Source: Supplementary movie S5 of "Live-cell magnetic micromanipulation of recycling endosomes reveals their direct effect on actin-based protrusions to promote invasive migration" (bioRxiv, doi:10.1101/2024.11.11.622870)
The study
The authors pull Rab25, a regulator of endocytic recycling, around inside living A2780 human ovarian cancer cells with a magnetic tip, and test what its position does to the cell edge. Rab25 carries mCherry and an anti-GFP nanobody, which binds microinjected GFP-coated magnetic nanoparticles (GFP-MNPs).

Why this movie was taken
It tests whether integrin β1 matters when Rab25 is pulled. The cell expresses nanobody-mCherry-Rab25 wild type and is in 3D cell-derived matrix (the movie legend also mentions fibronectin-coated coverslips). Left: merge of Rab25 (amber), GFP-MNPs (green) and F-actin (Lifeact-iRFP670, blue). Middle: GFP-MNPs. Right: brightfield with F-actin (magenta); the magnetic tip appears as a shadow. Labels mark magnet and antibody; the integrin β1 blocking antibody AIIB2 (10 µg/ml) is added at 27:00. Authors' arrowheads: yellow, before the magnet; orange, with the magnet; red, after antibody. Spinning disk confocal, one frame per 10 s, about 111 min; printed clock in min:s. Scale bar 10 µm. A title card opens the file.

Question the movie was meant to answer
How do the GFP-MNPs, F-actin and cell shape behave before the magnet, with it, and after the antibody is added?

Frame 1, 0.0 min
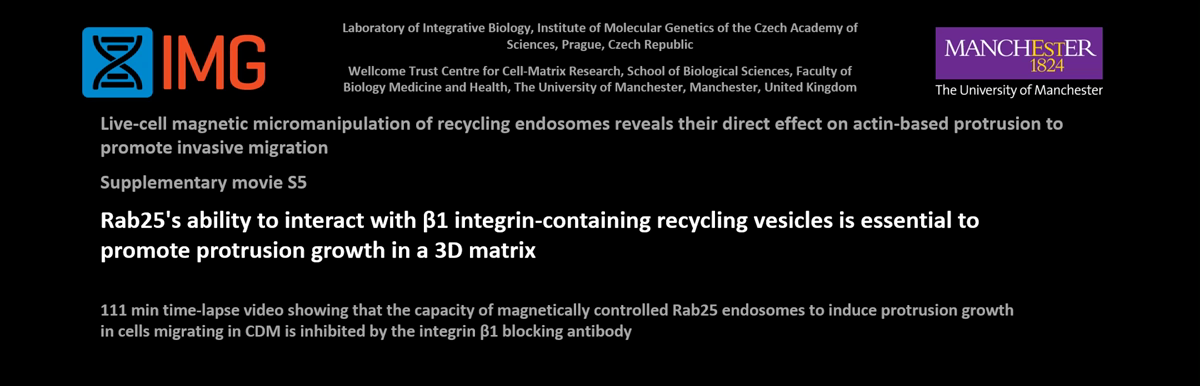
A2780 ovarian cancer cells crawl through fibrous matrix by extending actin-driven protrusions that grip fibronectin through integrins, chiefly α5β1. Those integrins are continually internalised and returned to the surface. In earlier work on these cells, Rab25, a Rab11-family GTPase on recycling endosomes, bound the β1 tail and kept α5β1 cycling near the tips of long pseudopods. At the edge, ligand-bound integrin can both anchor actin and signal through Rho-family GTPases to build more of it, so delivery of vesicles could in principle decide where the cell protrudes.

Here the nanobody on Rab25 captures GFP-coated magnetic particles, letting a magnet impose the endosomes' position. If position is instructive, F-actin should build and the edge advance where the particles gather. AIIB2, which blocks β1 from engaging its ligand, then asks whether that response needs working integrin. It should leave the magnetic pull itself intact, so particles might stay put while the protrusion fails. Loss of adhesion in general would be a rival explanation for any retraction.

This frame is only the title card, which states the authors' conclusion. No cell is visible yet, so the resting particle distribution, actin and shape before the magnet remain to be seen.

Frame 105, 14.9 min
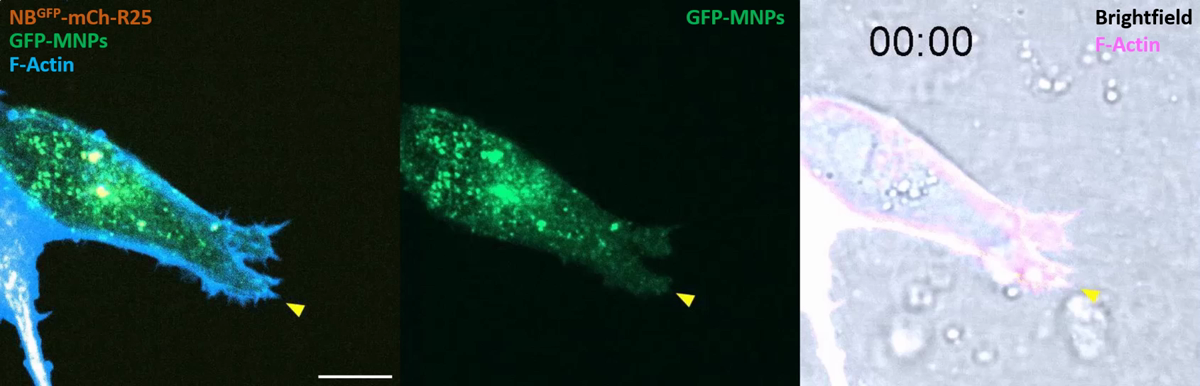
At rest (printed clock 00:00, no magnet label yet), the cell is already polarised: its long front process ends in two lobes edged with short actin spikes, and F-actin otherwise lines the cortex. The tip is therefore protrusive before any pull, so later growth has to be judged against the lower lobe marked by the authors' arrowhead.

Most particles sit well behind that edge. The largest clusters, where Rab25 and GFP-MNP signals overlap, lie ahead of the nucleus, roughly 25 µm from the tip, which suggests that the nanobody has captured particles on endosomes. This is probably the recycling compartment that Rab11-family vesicles often form near the centrosome. Many smaller puncta show little visible Rab25, so they may be unbound particles or carry too little Rab25 to detect. The lobes hold only faint, mostly diffuse GFP, leaving room for a clear accumulation if the magnet draws endosomes forward.

The adjacent actin-rich cell has no obvious particle signal, so it was probably not injected.

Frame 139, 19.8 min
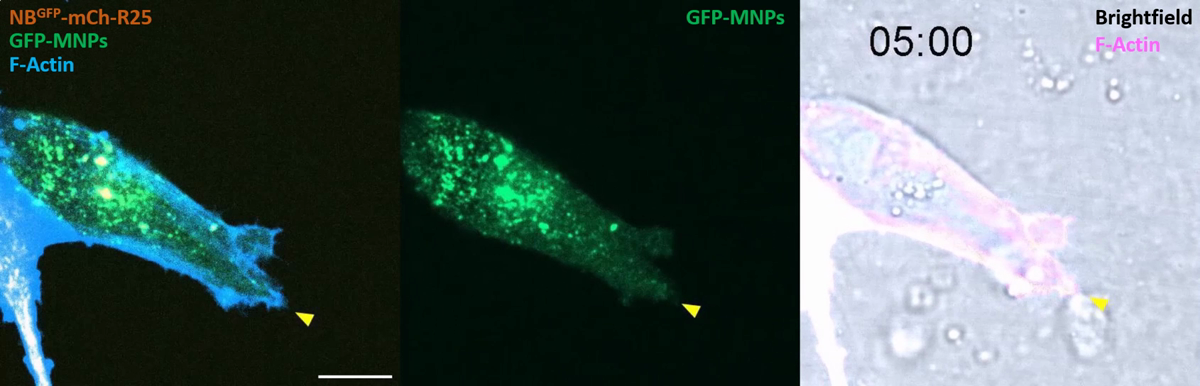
Without a magnet, the cell keeps rebuilding its front but gains little ground, which gives the baseline for the later pull. In the lower lobe, actin spikes and small ruffles appear and disappear between frames less than a minute apart, while the lobe changes from a broad, spiky edge to a narrower point. Its tip ends only about 1 µm further out after 5 min, and part of that comes from a slight forward shift of the cell body and its endosome clusters. The upper lobe loses its longest spikes and becomes blunter. Actin assembly at the tip is probably being nearly balanced by retrograde flow and retraction, though flow cannot be followed here.

The Rab25-positive clusters stay ahead of the nucleus. A sparse row of puncta still points toward the lower lobe, but none accumulate at its edge. The front can therefore remodel without a visible gathering of particles there, so a magnet effect would need to be sustained, directed growth beyond this turnover.

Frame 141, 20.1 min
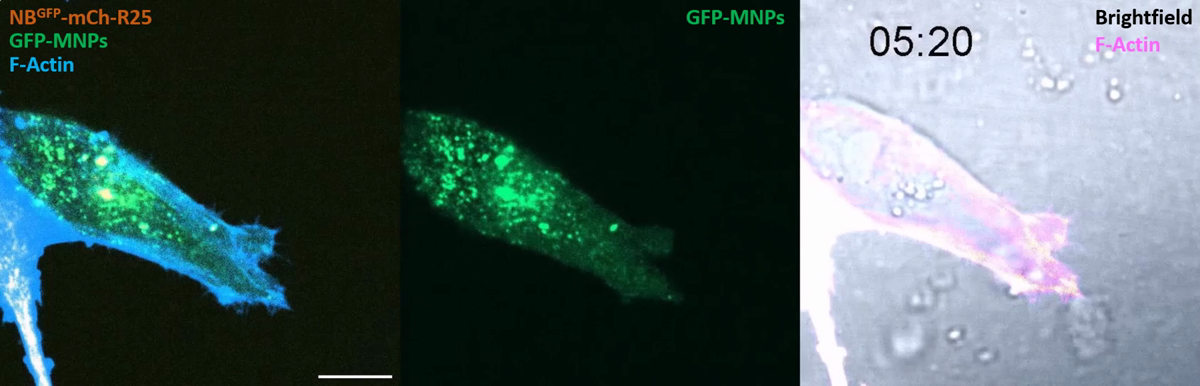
The magnetic tip is probably arriving ahead of the cell front: the brightfield background darkens within about 10 s, most strongly beyond the lower lobe, and the arrowhead marking the pre-magnet position has gone. No magnet label is visible yet, so this is best treated as the start of the pull.

The endosomes have not visibly responded. The Rab25-positive clusters remain ahead of the nucleus, and no particles have gathered in either lobe. A lag would be expected, because magnetic force falls steeply with distance and the particles must move through crowded cytoplasm, probably while held by microtubule motors and other cytoskeletal links.

The lower lobe puts out a few short actin spikes at its tip and underside, but these are within its earlier turnover. Actin looks stronger in the brightfield overlay mainly because the background is darker; the fluorescence merge shows no clear build-up. Any magnet-driven growth should therefore appear after this point.

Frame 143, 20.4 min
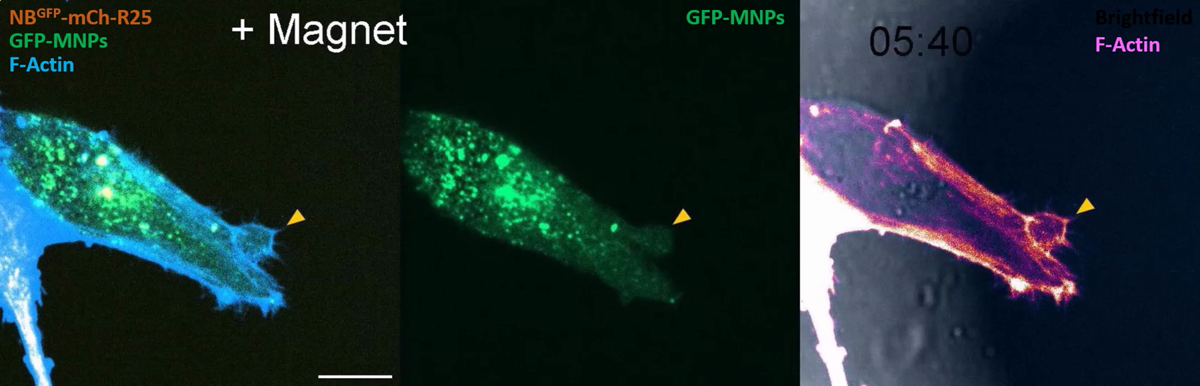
The magnet is now on (label present, brightfield darkened across and beyond the cell front), but within 20 s the Rab25 endosomes have not been visibly redistributed. The large Rab25-positive clusters and the puncta behind the front keep nearly the same places. One small GFP punctum stands out at the lower lobe's tip; a single particle could have got there by ordinary transport, or simply come into focus, so it is not yet accumulation.

The upper lobe has become rounder, with F-actin concentrated in a rim bearing short spikes around a dimmer centre, while the lower lobe has lost its longest tip spike. Since no particles have gathered in the upper lobe, this is probably the front's usual turnover rather than a response to Rab25. The sharper actin in the brightfield overlay again reflects the tip's shadow.

The authors' arrowhead now marks the upper lobe, so my earlier choice of the lower lobe as the reference was too narrow: the response should be judged in both.

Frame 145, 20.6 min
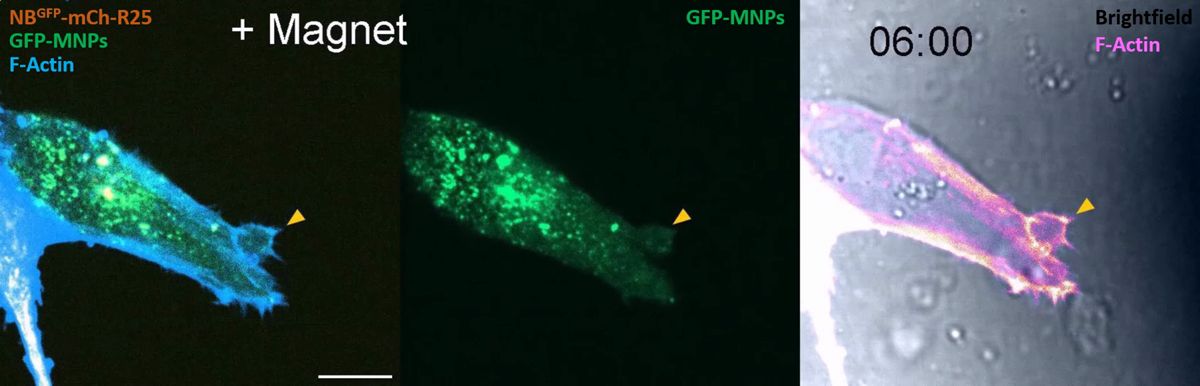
The cell shows no clear response over these 20 s, and the pull itself is probably not yet steady. The brightfield lightens sharply around the front, leaving the darkest shading farther ahead of the cell, so the magnetic tip is likely still being positioned. My earlier statement that the magnet was "now on" therefore went too far: the label does not tell us when a constant force began.

The Rab25-positive clusters and the puncta behind the front hold their places, consistent with endosomes still held by motors, cytoskeleton and crowded cytoplasm, or with too weak a force. The small GFP punctum at the lower lobe's tip persists, which makes a momentary focus effect less likely, but one particle is still not accumulation. The upper lobe keeps its actin rim and reshapes a few short spikes without clear net advance, within its earlier turnover. The paler actin in the overlay reflects the brighter background, not lost filaments.

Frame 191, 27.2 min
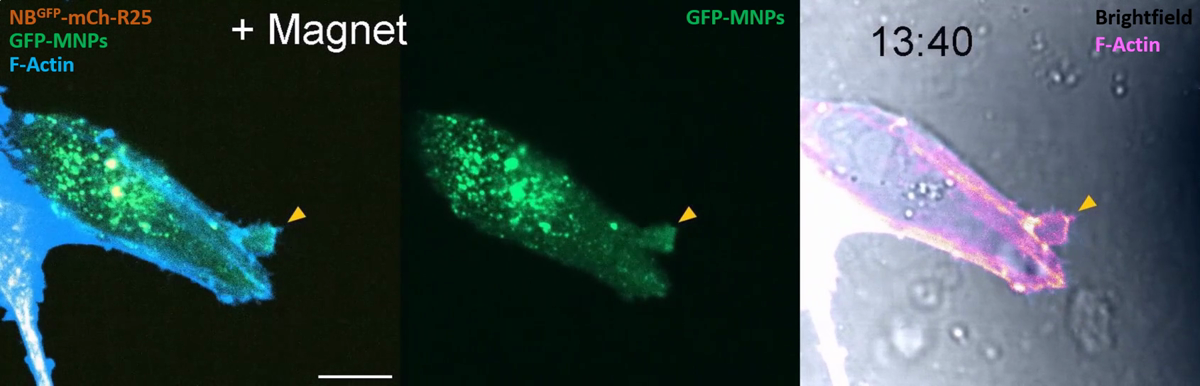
The particles are probably beginning to respond to the pull, but the cell edge is not. Over nearly 8 min, hazy GFP-MNP signal rises gradually in the upper lobe until it is brighter than in the process just behind it, with a weaker rise in the lower lobe. Single particles or small, unresolved vesicles would move through crowded cytoplasm more easily than large clusters, so they may arrive first. Rab25 is not visible in the lobes, so this could be unbound particles, or partly a thicker lobe.

The large Rab25-positive clusters stay just ahead of the nucleus. Their forward drift of about 1 µm matches that of the cell body, so it is not selective transport. The punctum at the lower lobe's tip is gone, and was not the start of accumulation.

The upper lobe swaps its spiky rim for a blunter edge without clear advance, while the lower lobe loses spikes and retracts about a micrometre. Particle enrichment here therefore precedes any visible actin build-up or growth.

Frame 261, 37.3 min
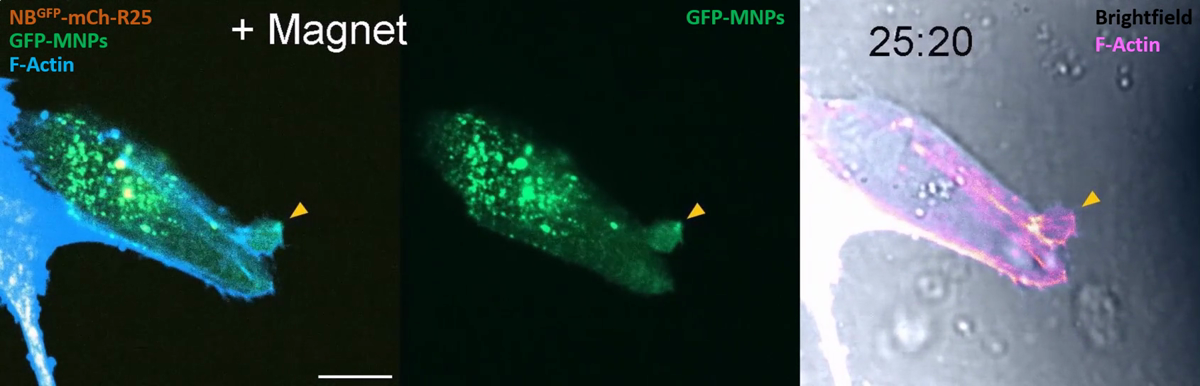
The magnet keeps gathering particles into the upper lobe without yet producing sustained growth. The hazy GFP-MNP signal there goes on rising for about the first 10 min and then levels off, from roughly equal to the process behind it to about 1.4 times as bright, while the process itself does not brighten. It ends strongest along the lobe's distal margin. Enrichment in one lobe alone, weighted toward the magnet side, fits a continuing forward pull better than lobe thickening. Rab25 itself is still not visible in the lobe, so these particles may carry too little of it to detect.

The upper lobe rounds up, grows spikes around 19 min on the clock, then broadens, ending less than about 1 µm further out. Its F-actin rim does not strengthen as the particles collect. The lower lobe becomes smoother, with no clear net gain.

The large Rab25-positive clusters move forward about 1.0-1.3 µm, and the trailing edge of the cell advances by a similar amount, drawing away from its neighbour. The clusters are therefore probably carried with the cell body, perhaps by rear contraction, rather than selectively pulled. With AIIB2 due under two minutes later, this leaves only a weak pre-antibody edge response to compare against.

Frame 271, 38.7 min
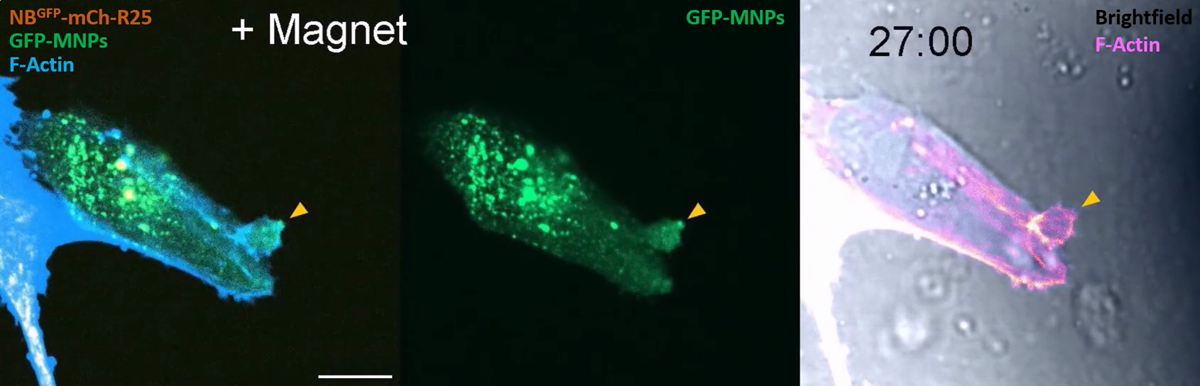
The cell reaches the antibody step essentially unchanged, so this frame is its last pre-AIIB2 reference: a small GFP-MNP pool held in the upper lobe, with little net growth. Over these 100 s the hazy particle signal stays there, strongest at the distal corner facing the arrowhead, which supports a continuing hold by the magnet. The large Rab25-positive clusters stay ahead of the nucleus, and Rab25 is still not visible in either lobe.

F-actin keeps turning over at the edge. The upper lobe reshapes its rim and short spikes, and the lower lobe extends a few along its tip and underside, but neither clearly advances.

The clock reads the time of AIIB2 addition, although no antibody label shows yet. No effect would be expected immediately: the antibody must mix through the medium and reach β1 at the cell surface, and adhesions already engaged with matrix would probably take time to release.

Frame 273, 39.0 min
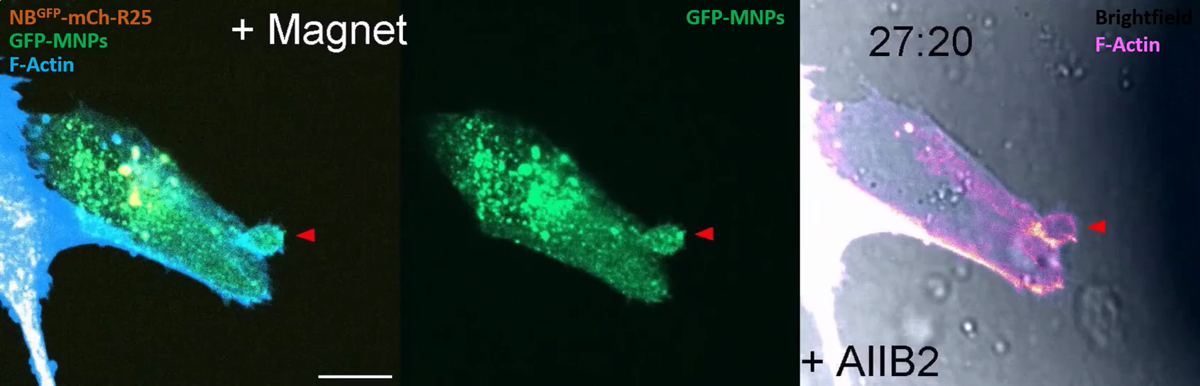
The cell has not visibly answered AIIB2, which is now labelled as added; both lobes keep their reach to within about a micrometre. The upper lobe looks rounder with a narrower base, but that is within its earlier reshaping. Twenty seconds is probably too short for the antibody to mix in, bind β1 and release adhesions.

The particle pattern changes in a single 10 s step: GFP-MNP signal brightens throughout the cell, new puncta appear around the endosome clusters and in both lobes, and actin fibres along the process fade. Because this occurs everywhere at once, a focal shift or imaging pause during antibody addition is more likely than transport or actin loss.

The new view does show discrete puncta in the upper lobe, one bright at its distal corner, so the earlier haze probably included particles or vesicles out of focus. Rab25 remains undetected there. Particle amounts and internal actin after AIIB2 should be compared with this frame, not the last one.

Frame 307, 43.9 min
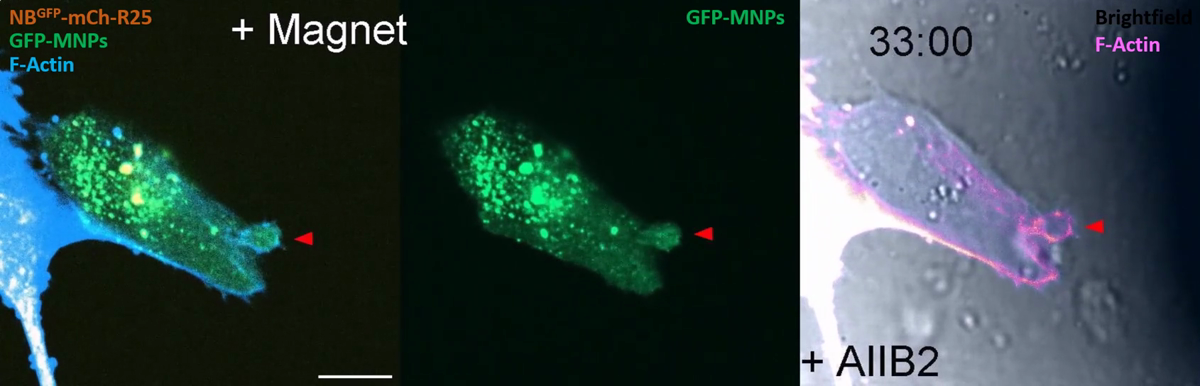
The cell shortens from both ends in the first 6 min after AIIB2, while its endosomes stay put. The lower lobe loses much of its spiky fringe and draws back a little over 1 µm. At the rear, the margin pulls away from the neighbour by almost 2 µm, opening a gap crossed by thin strands that are probably retraction fibres. The rear was already creeping forward under the magnet, but it now moves about twice as fast, so weaker β1 grip is a plausible cause. Focus settling may exaggerate the shift somewhat.

The upper lobe cycles between spiky and rounder, ending slightly smaller on a thinner neck with its tip within about half a micrometre. F-actin along its rim largely holds, then begins to weaken in the last minute or so, and the lower lobe's margin thins too. Blocked β1 could be taking away both the anchorage and the signal that sustain actin there.

GFP-MNP signal remains in the upper lobe and the Rab25-positive clusters barely move, so these edge changes do not follow a visible loss of particles. The diffuse GFP haze fades throughout the process, probably from focus settling or bleaching. The strong cortex and overall elongated shape persist, arguing against wholesale detachment so far.

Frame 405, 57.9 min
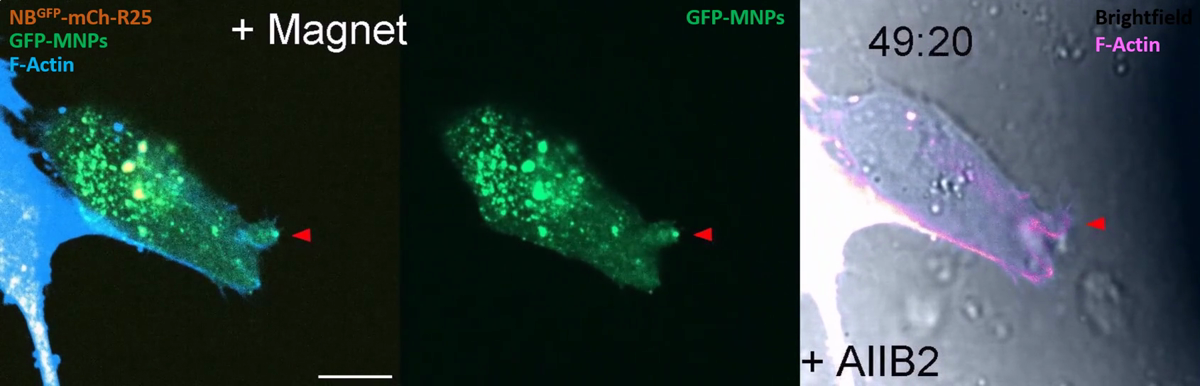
The particles stay gathered at the edge, but the edge does not grow. Over these 16 min under AIIB2, the GFP-MNP signal in the upper lobe changes from a rounded pool to a thinner lobe with one bright punctum at its very tip, first clear by about 36 min on the clock and persistent from about 42 min. A similar spot sat at the lobe's distal corner when AIIB2 was added, and the lobe's average signal stays level, so the magnet is probably re-concentrating an existing pool against the distal membrane rather than bringing in many more particles. Rab25 is still not visible there.

The upper lobe loses its continuous F-actin rim within the first 6 min, when the rim signal falls by about a third, and it becomes a narrow, irregular projection with fine spikes. Its tip keeps its reach. The cortex along the cell's lower side stays almost unchanged over those same minutes, so bleaching alone is a poor explanation, though focus could contribute. Blocked β1 may be lowering actin assembly or support at the tip. The lower lobe narrows and ends slightly further back, by under 1 µm.

The Rab25-positive clusters hold and the rear stops drawing in, so general detachment remains unlikely. The weak pre-antibody growth still limits any verdict on AIIB2.

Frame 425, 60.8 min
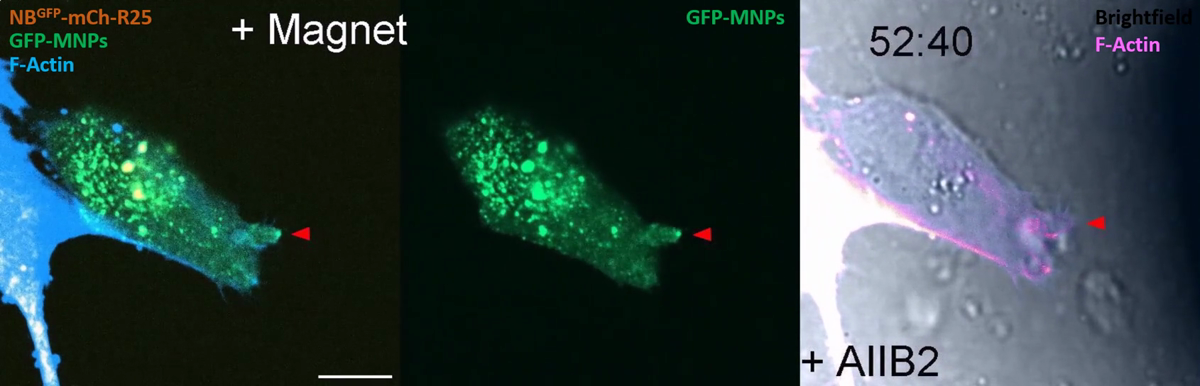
The magnet keeps its small pool of particles at the tip of the upper lobe, and the cell still does not turn this into growth. The distal GFP-MNP punctum persists throughout these 3 min and looks slightly brighter at the end, while the lobe narrows a little and its tip stays within about half a micrometre. Only fine actin spikes form around it, with no renewed continuous rim. Under β1 blockade, particle position and edge advance thus remain uncoupled, although Rab25 is still undetected at that tip.

The lower lobe gives up a little ground, probably under 1 µm, and the F-actin along its margin becomes patchier, ending as short segments and a bright spot. Weaker adhesion there could let actin flow back or contract, but the change is close to ordinary turnover.

The Rab25-positive clusters and the rear of the cell hold their places, so any loss of support is local to the front rather than general detachment.

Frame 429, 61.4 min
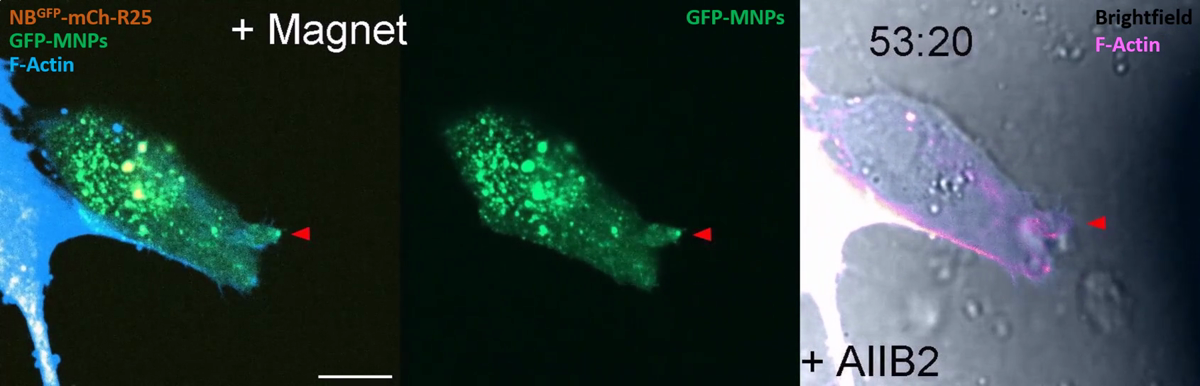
The cell is in a near-steady state under the magnet and AIIB2, with no clear change over these 40 s. The GFP-MNP punctum stays at the tip of the upper lobe without growing, so the slight brightening I noted last time was probably fluctuation rather than continued loading.

F-actin remains strongest in a patch at the lobe's base and a short strand along its underside, while the tip holding the particles carries only fine spikes that change slightly without advancing. Actin assembly is therefore not visibly focused where the particles sit, as might be expected if the tip lacks engaged β1. The lobe does not collapse either, so residual adhesion or cortical stiffness probably supports it. The lower lobe and the Rab25-positive clusters keep their places.

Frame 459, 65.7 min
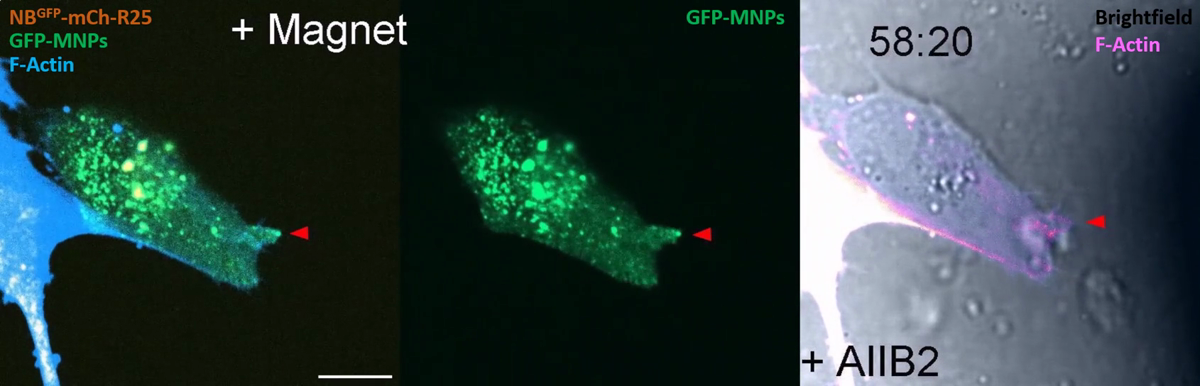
The cell holds its near-steady state for another 5 min under the magnet and AIIB2: the particles stay at the front, and neither lobe gains ground. The GFP-MNP punctum remains at the tip of the upper lobe, whose outer part thins into a narrow wedge while its reach is unchanged. The lower lobe loses most of the fine actin spikes along its underside and becomes smoother and more angular, with its corner still in place.

Lobes that thin and smooth without retracting suggest that actin assembly at the margin is weak while a few attachments, or cortical tension between them, still hold the corners. Residual β1 or other matrix receptors could provide those attachments, but spikes came and went before the antibody too, so this is not specific evidence of β1 loss.

The Rab25-positive clusters, still ahead of the nucleus, do not shift forward. Only the small particle pool, without detectable Rab25, therefore reports the pull at the edge.

